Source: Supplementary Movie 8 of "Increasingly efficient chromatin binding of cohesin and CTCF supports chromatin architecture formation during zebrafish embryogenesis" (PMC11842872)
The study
The authors image single molecules of the cohesin subunit Rad21 and of CTCF in live, developing zebrafish embryos, to measure how they bind chromatin and move at different stages.

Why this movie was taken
It is an example of short-bound Rad21 at shield stage. The embryo was injected at the 1-cell stage with mRNA for HaloTag-Rad21 (HT-Rad21, labelled with JF549 dye) and the nuclear membrane marker eGFP-Lap2β. Left: single HT-Rad21 molecules. Right: the Lap2β signal. Illumination is the short TACO scheme: single detection frames and dark times alternate with runs of ten continuous frames (11.7 ms each), so frames are unevenly spaced in time. A track counts as short-bound if it survives one short dark time (0.2 s) but is not detected after the following long one; only such tracks are shown. The legend does not explain the blue circles or the blue and dashed outlines. The printed clock runs from 0.00 to 42.07 s; reflected light-sheet microscope; scale bar 5 µm.

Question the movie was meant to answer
How far do short-bound HT-Rad21 molecules move from frame to frame in a shield-stage nucleus?

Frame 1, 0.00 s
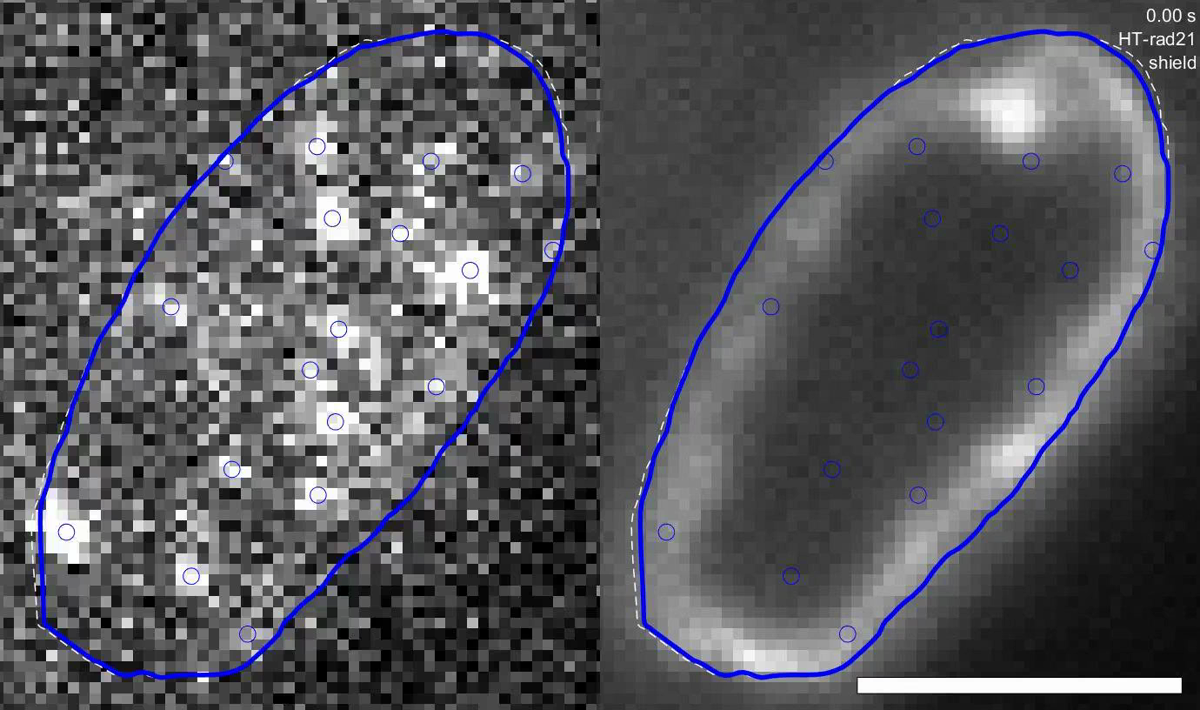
Rad21 is the kleisin subunit that closes the cohesin ring by bridging the Smc1 and Smc3 heads. In other systems, Nipbl helps cohesin load and extrude chromatin loops, CTCF can halt it, and Wapl releases it. Between long engagements, cohesin also contacts chromatin briefly, in nonspecific sampling or perhaps failed loading. This experiment selects those short contacts: molecules that outlast a 0.2 s dark time but are gone after the next long one. The ten-frame bursts then test how far each moves, a motion that combines the jiggling of the chromatin fibre with any sliding or loosening of the molecule's hold.

The cell, in a gastrulating embryo, appears to be in interphase: Lap2β forms a continuous rim around an elongated nucleus roughly 11 by 6 µm, so the envelope is closed. The brighter Lap2β patches may be folds or thicker stretches of membrane. Inside, HT-Rad21 appears as scattered compact spots, including some near the rim. A spot this compact suggests a molecule that stayed nearly still during the 11.7 ms exposure, whereas freely diffusing Rad21 would probably blur into the background. The circles seem to mark detections, some very faint. Only labelled molecules in the thin light sheet are seen, and one frame cannot yet show binding time or movement.

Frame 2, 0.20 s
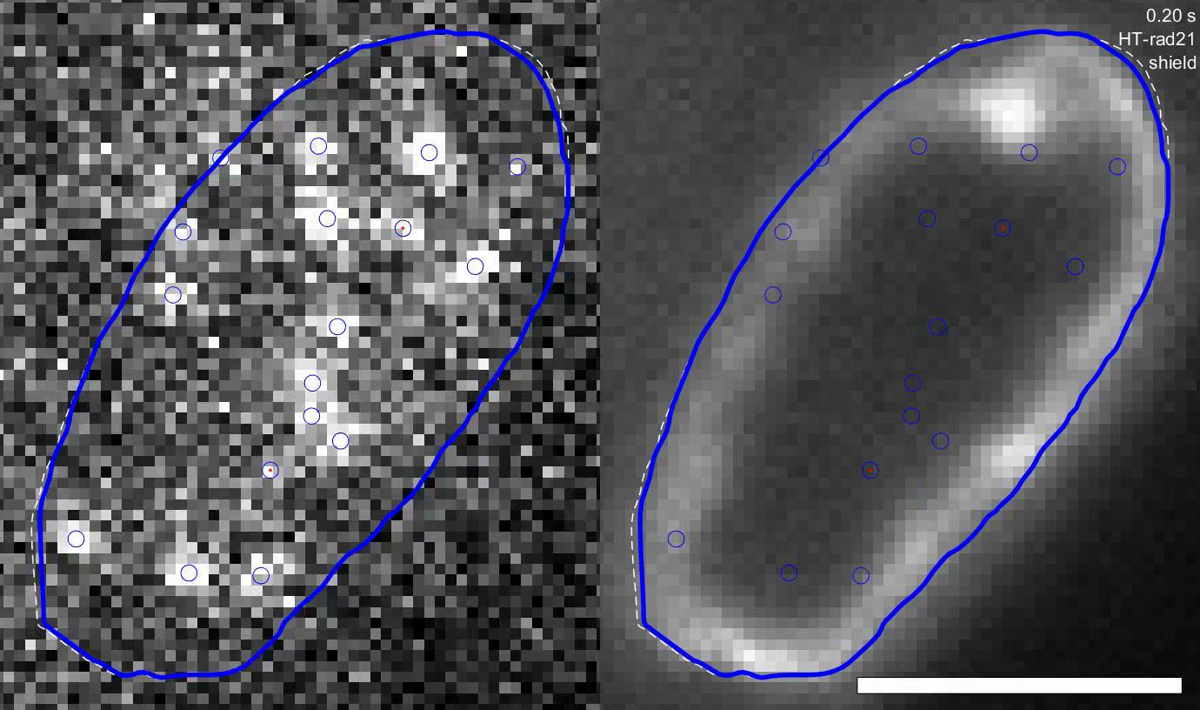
Much of the visible HT-Rad21 appears to hold onto chromatin across this 0.2 s gap. About a dozen detections reappear within roughly 0.2 µm of where they were, about half of them within 0.1 µm. Freely diffusing Rad21, measured at about 1.5 µm²/s in mouse cells (PMC5446243), would typically wander about 1 µm in that time. The small offsets probably combine chromatin jiggling with localization error, so they do not yet show cohesin sliding.

Elsewhere Rad21 turns over: a few detections, such as those at the right and lower rim, are gone, and new ones appear near the left rim and lower interior. Unbinding, bleaching, dye blinking or movement through the thin light sheet could each explain this.

Two detections now carry a central dot, probably marking the selected short-bound tracks. One has a neighbouring detection about 0.1 µm away in the previous frame, the other only one about 0.6 µm away, so whether either is the same molecule is unclear. The Lap2β picture is not renewed between these two frames, so it cannot report nuclear drift; the many spots that keep their places argue against it.

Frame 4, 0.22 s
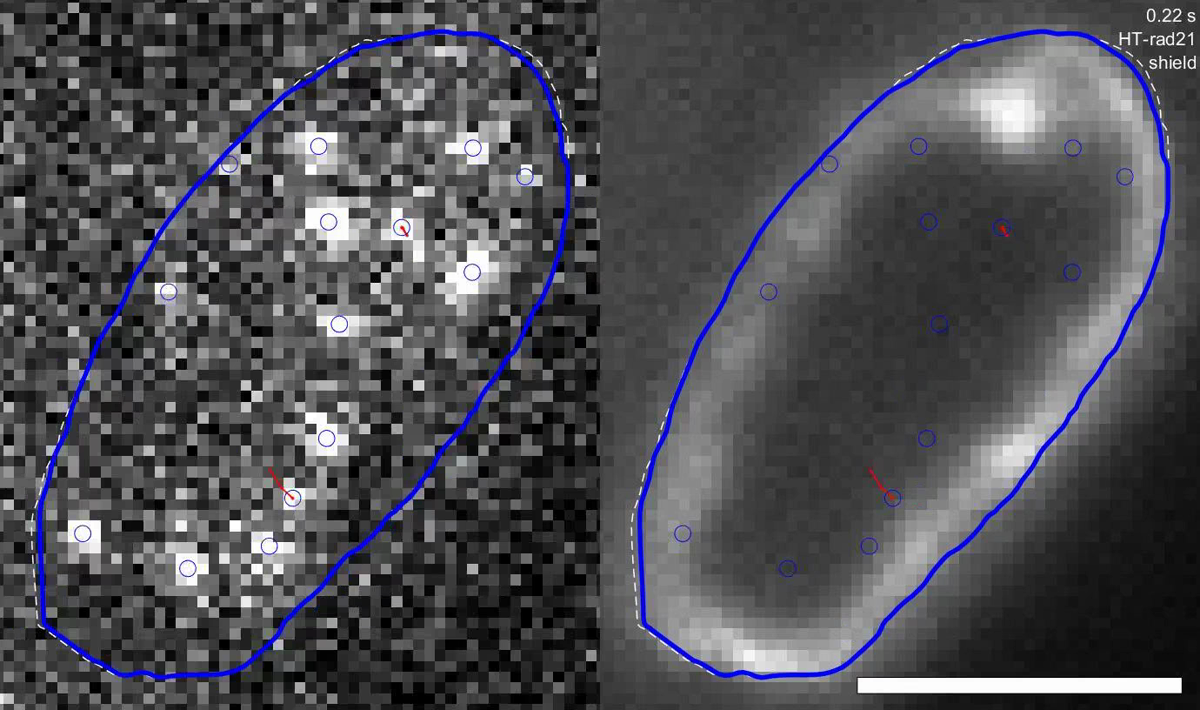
The two selected Rad21 molecules behave very differently over these 23 ms. The upper one moves about 0.12 µm, then comes back about as far, ending almost where it began, as expected if chromatin holds it and chromatin jiggling plus localization error account for the steps. The lower one steps about 0.3 and then 0.25 µm toward the nearby rim, roughly 0.55 µm in all. Each step corresponds to 1–2 µm²/s, within the range of free diffusion, and loop extrusion, around 1 kb/s in vitro, is far too slow to cause it. It may have let go or be only loosely held, although linking of two different dim molecules could mimic this. Two steps cannot establish a direction.

The growing trails support the central dots as markers of selected tracks. Among unselected Rad21, most detections stay within about 0.1 µm, while one near the upper right appears to shift by about 0.7 µm. The central group falls from three detections to one, through departure, blinking or lost detection.

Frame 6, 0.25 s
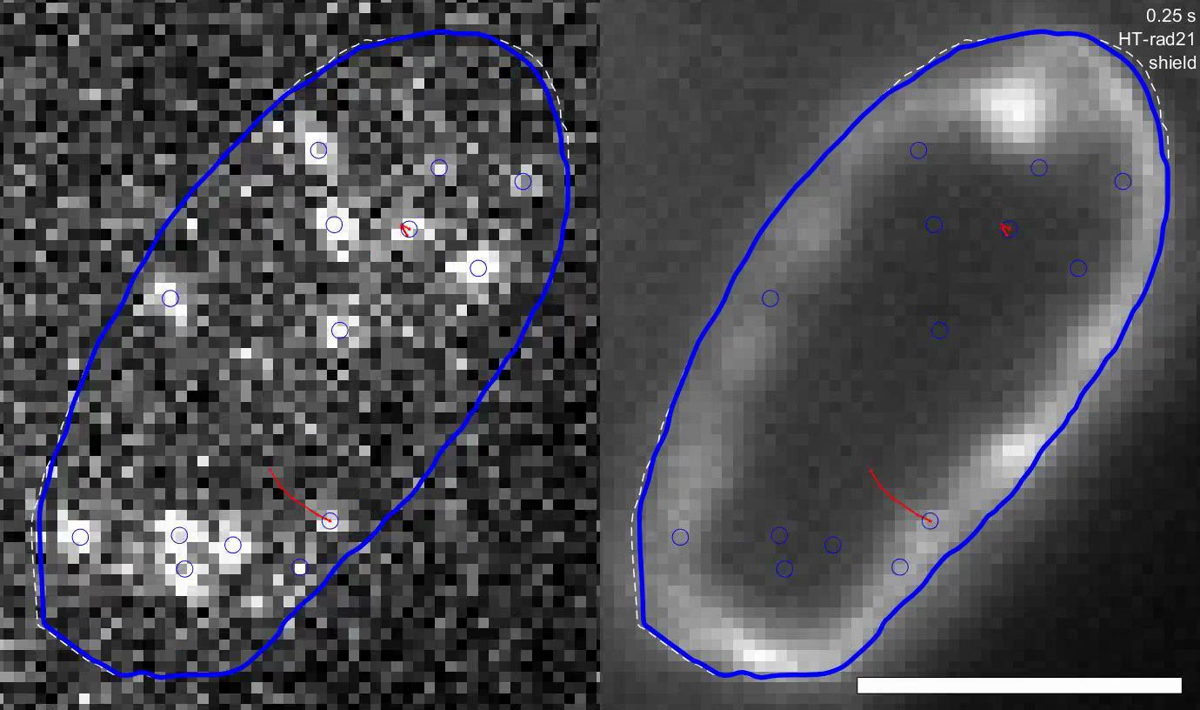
The two selected Rad21 molecules continue to diverge. The upper one stays confined, with two more steps of about 0.05 and 0.13 µm, so it probably still rides on chromatin. The lower one steps about 0.45 and then 0.2 µm, ending beside the Lap2β rim some 1.2 µm from its start after four steps (about 47 ms). That is hard to square with stable chromatin binding; it is probably diffusing or only transiently touching chromatin, although its spot is dim and mislinking remains possible. Four outward steps can arise by chance and do not show transport or tethering at the envelope.

Among unselected Rad21, at least six detections remain within roughly 0.1 µm, including the bright upper ones, consistent with chromatin holding them. One beside the right rim vanishes for a frame and returns in nearly the same place, probably blinking or missed detection, so a single disappearance need not mean unbinding. The lower-central molecule is no longer detected, while several spots now crowd the lower interior, possibly through arrivals or movement into focus.

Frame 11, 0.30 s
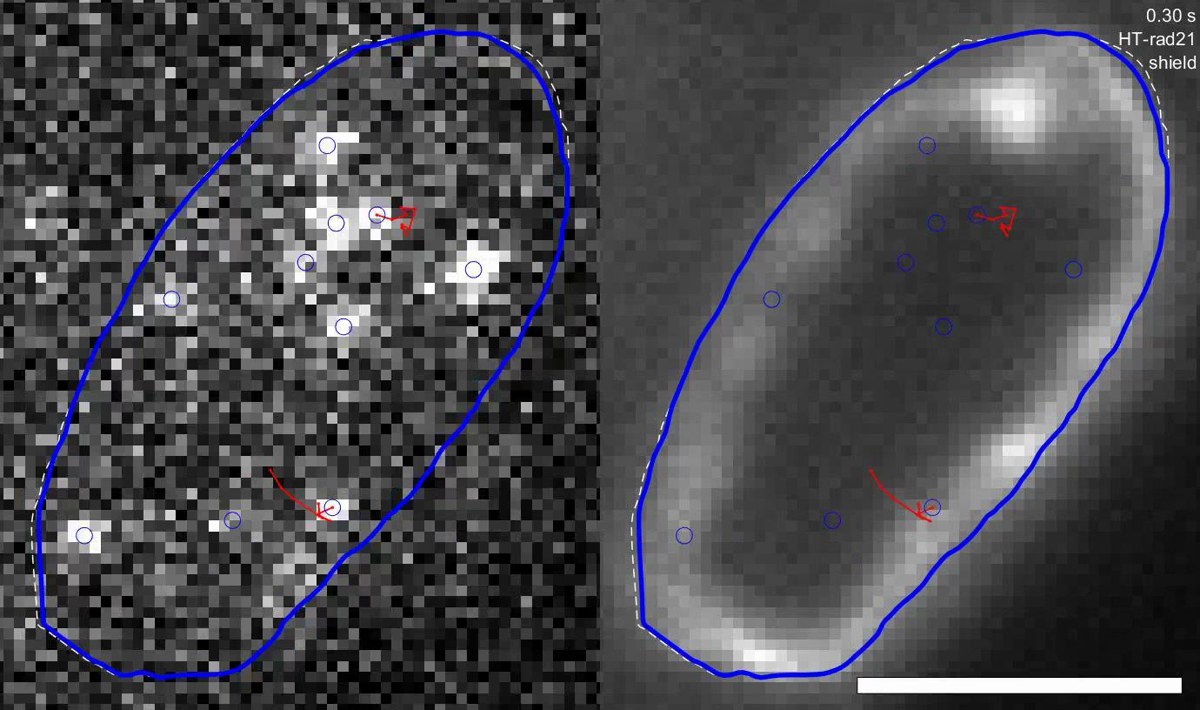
The two selected Rad21 molecules have partly exchanged behaviours over these five steps (about 58 ms). The lower one slows beside the Lap2β rim, with steps of roughly 0.05–0.25 µm that reverse and a net shift of only 0.2 µm, and its spot becomes brighter and more compact. It has probably touched chromatin near the envelope, though the nearby nuclear boundary or a chance cluster of short diffusive steps could also confine it.

The upper one loosens, taking steps of about 0.3, 0.2, 0.1, 0.25 and 0.25 µm and ending roughly 0.5 µm away, so the earlier reading that it stays held on chromatin no longer fits. It may have come off or be weakly held; mislinking is less likely because a spot is visible along the path.

Six unselected molecules stay within about 0.15 µm, ruling out nuclear drift. The lower-interior group spreads and fades within about 40 ms, leaving one dim detection, as expected for mostly unbound or briefly touching Rad21.

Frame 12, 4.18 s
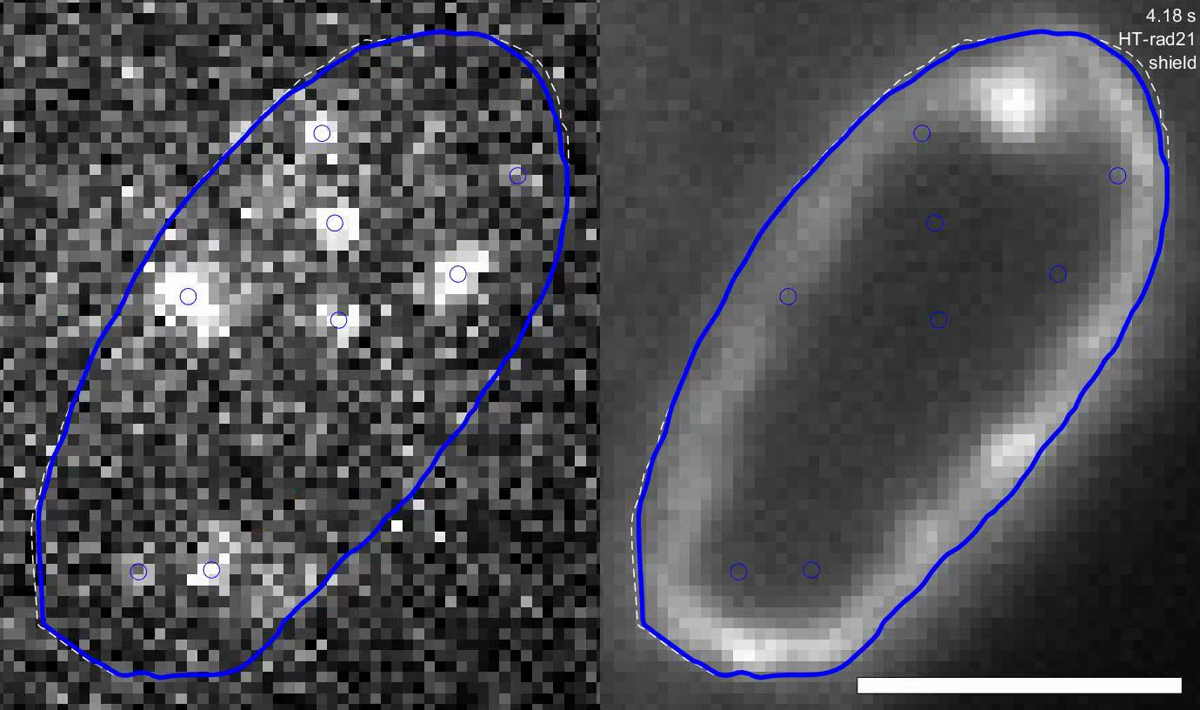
The Rad21 population sorts itself by how firmly it is held over this 3.9 s gap, presumably the long dark time. Both selected molecules are gone, as the short-bound label requires, so their loss is not independent evidence of unbinding. Bleaching should be limited without illumination, making release or movement out of the light sheet more likely. The lower molecule's pause beside the Lap2β rim was therefore probably no lasting attachment.

Five unselected spots lie within about 0.25 µm of earlier sites, one of them almost exactly in place and another a dim one near the upper right rim that detection missed in the last frame of the burst. They are probably longer-bound cohesin riding on chromatin, whose motion over seconds can give such shifts, though replacement by other molecules remains possible. Extrusion could be hidden in these shifts. A sixth spot, beside the left rim, also lies about 0.25 µm away but is two to three times brighter and broader, suggesting better focus or a second molecule nearby.

Elsewhere Rad21 turns over: the old lower detections vanish and two appear 0.8–1 µm away, too far to link confidently. The envelope, in a renewed picture, has moved less than 0.1 µm.

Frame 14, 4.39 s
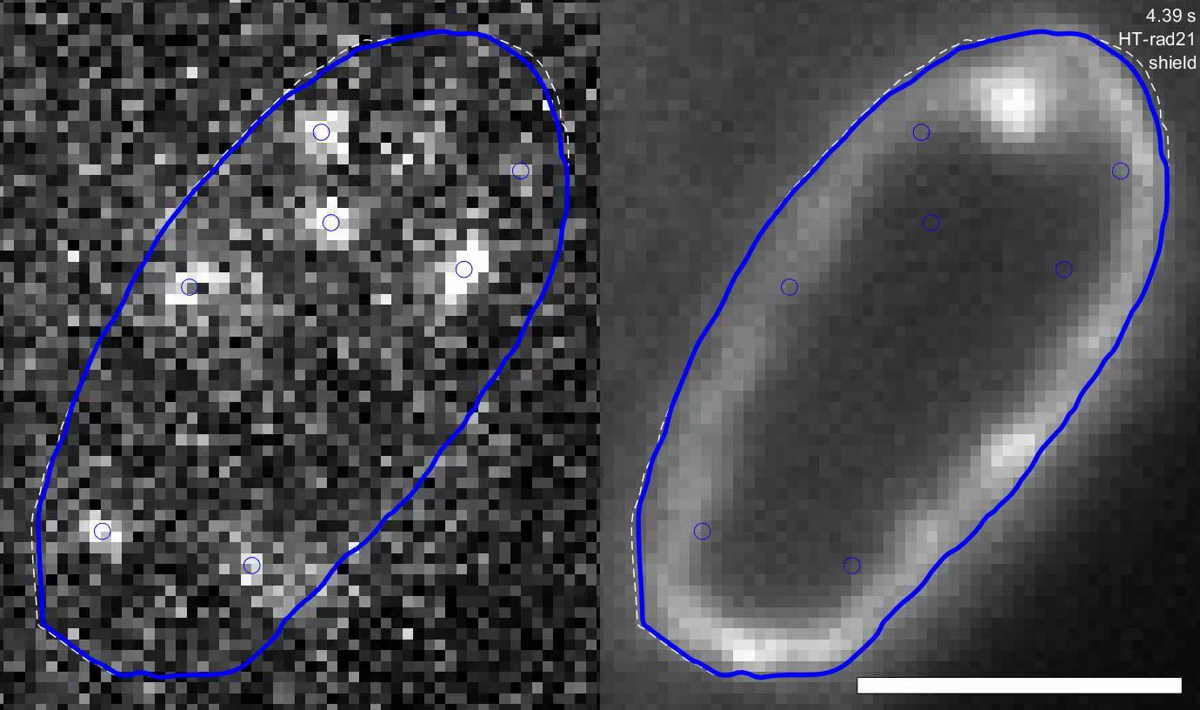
Six Rad21 molecules hold their places across the 0.2 s dark time. Five lie within about 0.17 µm of their earlier sites and the left-rim spot within about 0.2 µm, as expected for binding to jiggling chromatin. Five of these, including the left-rim spot, are found again 12 ms later, each within about 0.1 µm. The sixth, in the central interior, dims and then disappears, through release, a focus shift, bleaching or blinking. The left-rim spot abruptly loses much of its brightness and breadth while staying put. That makes a second nearby molecule that left or went dark more likely than better focus alone, though blinking remains possible.

Toward the lower end, one compact spot appears about 0.7 µm from the nearest earlier detection and then shifts only about 0.13 µm, perhaps a new chromatin contact. A dim neighbour shifts about 0.4 µm in 12 ms, suggesting diffusion or localization error. Three faint detections last one frame and may be noise or passing molecules. No selected track is marked here, so these steps do not describe short-bound motion.

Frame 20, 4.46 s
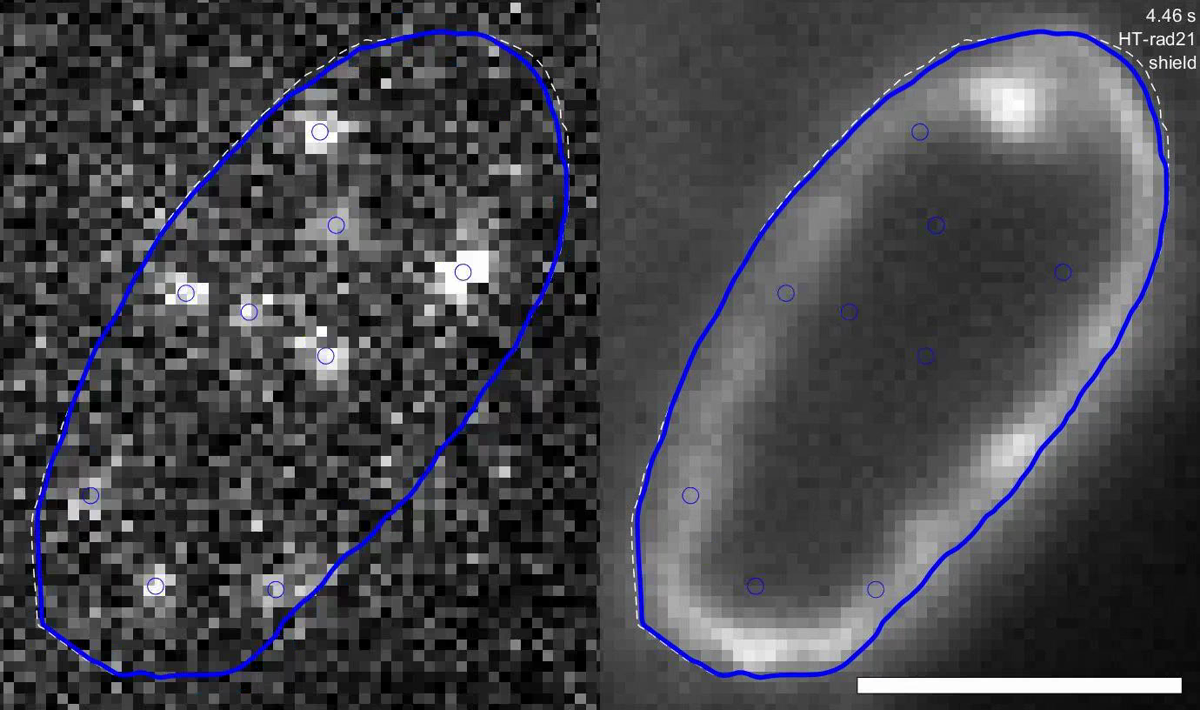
Rad21 splits into a held and a mobile population over these 70 ms. Three bright upper molecules stay within about 0.1 µm at nearly every step, as expected for cohesin riding on chromatin, although the middle one dims abruptly at the end.

Toward the lower end, one molecule crosses about 1.5 µm of nucleoplasm in shrinking steps, from roughly 0.3–0.6 to 0.1 µm. It probably diffuses and then slows, perhaps touching chromatin. The compact spot I took for a possible new contact steps about 0.4 and 0.3 µm along the rim before slowing, so if the tracking is right, that hold was brief at best. The left-rim spot strays about 0.4 µm and returns, through a loose hold or poor localization of a dim, spread-out spot.

Two molecules also appear in the central interior, one moving about 0.3 µm per frame, the other nearly still over its single step. No selected track is marked, so none of this measures short-bound motion.

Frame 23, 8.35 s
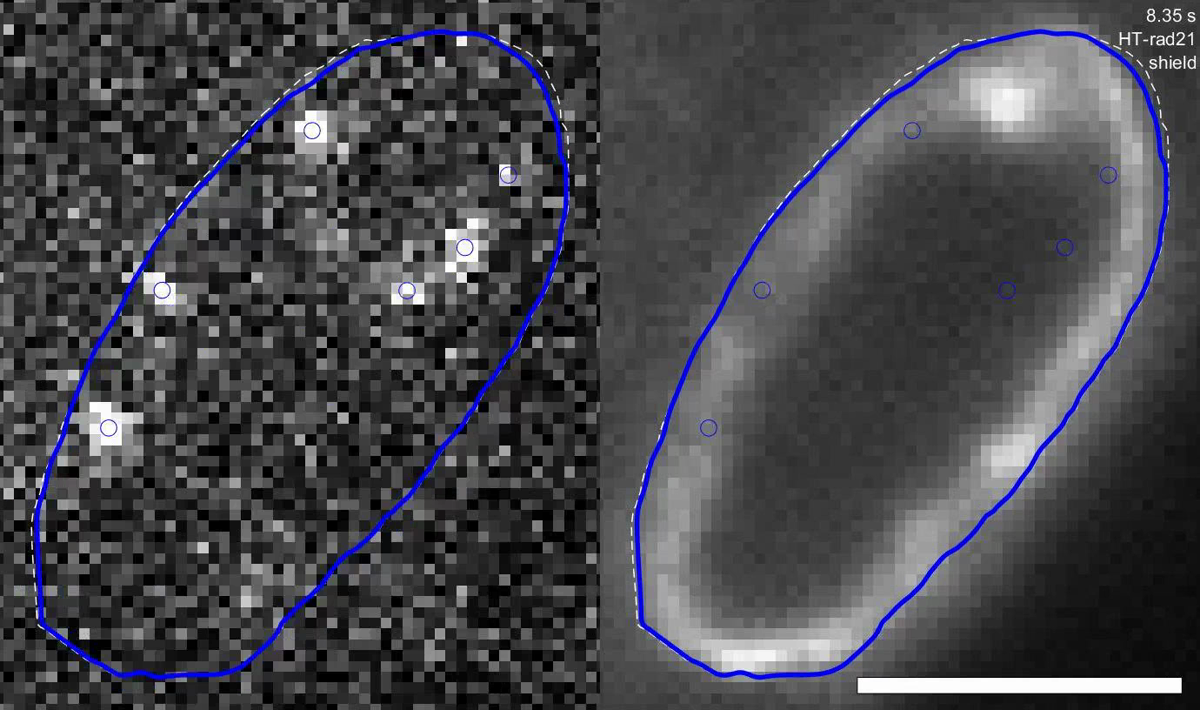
The cohesin population goes through another sorting round. In the last 23 ms of illumination the molecule that had crossed the lower nucleoplasm is lost, so its slowing gave no lasting hold, or it blinked, bleached or left the sheet. The lower-end molecule beside the left rim is still there in the last lit frame, after a step of about 0.4 µm, and is lost only across the next 3.9 s gap. The bright central molecule moves by about 0.45 and then 0.2 µm and is also gone after that gap; both look too mobile for stable binding.

Four spots remain near earlier positions. The uppermost returns within about 0.1 µm and the others within about 0.1–0.35 µm, probably longer-bound cohesin carried by slowly moving chromatin. The dim one near the upper right rim has kept within about 0.25 µm of one site since the first frame, so repeated chance matches are unlikely.

The middle upper molecule leaves only a faint smear, perhaps through release or defocus. New compact spots appear in the right interior and beside the left rim. The latter lies about 1.4 µm from the last left-rim position, more likely a different molecule. Lap2β still outlines a closed nucleus that has shifted very little, and no short-bound track is marked.

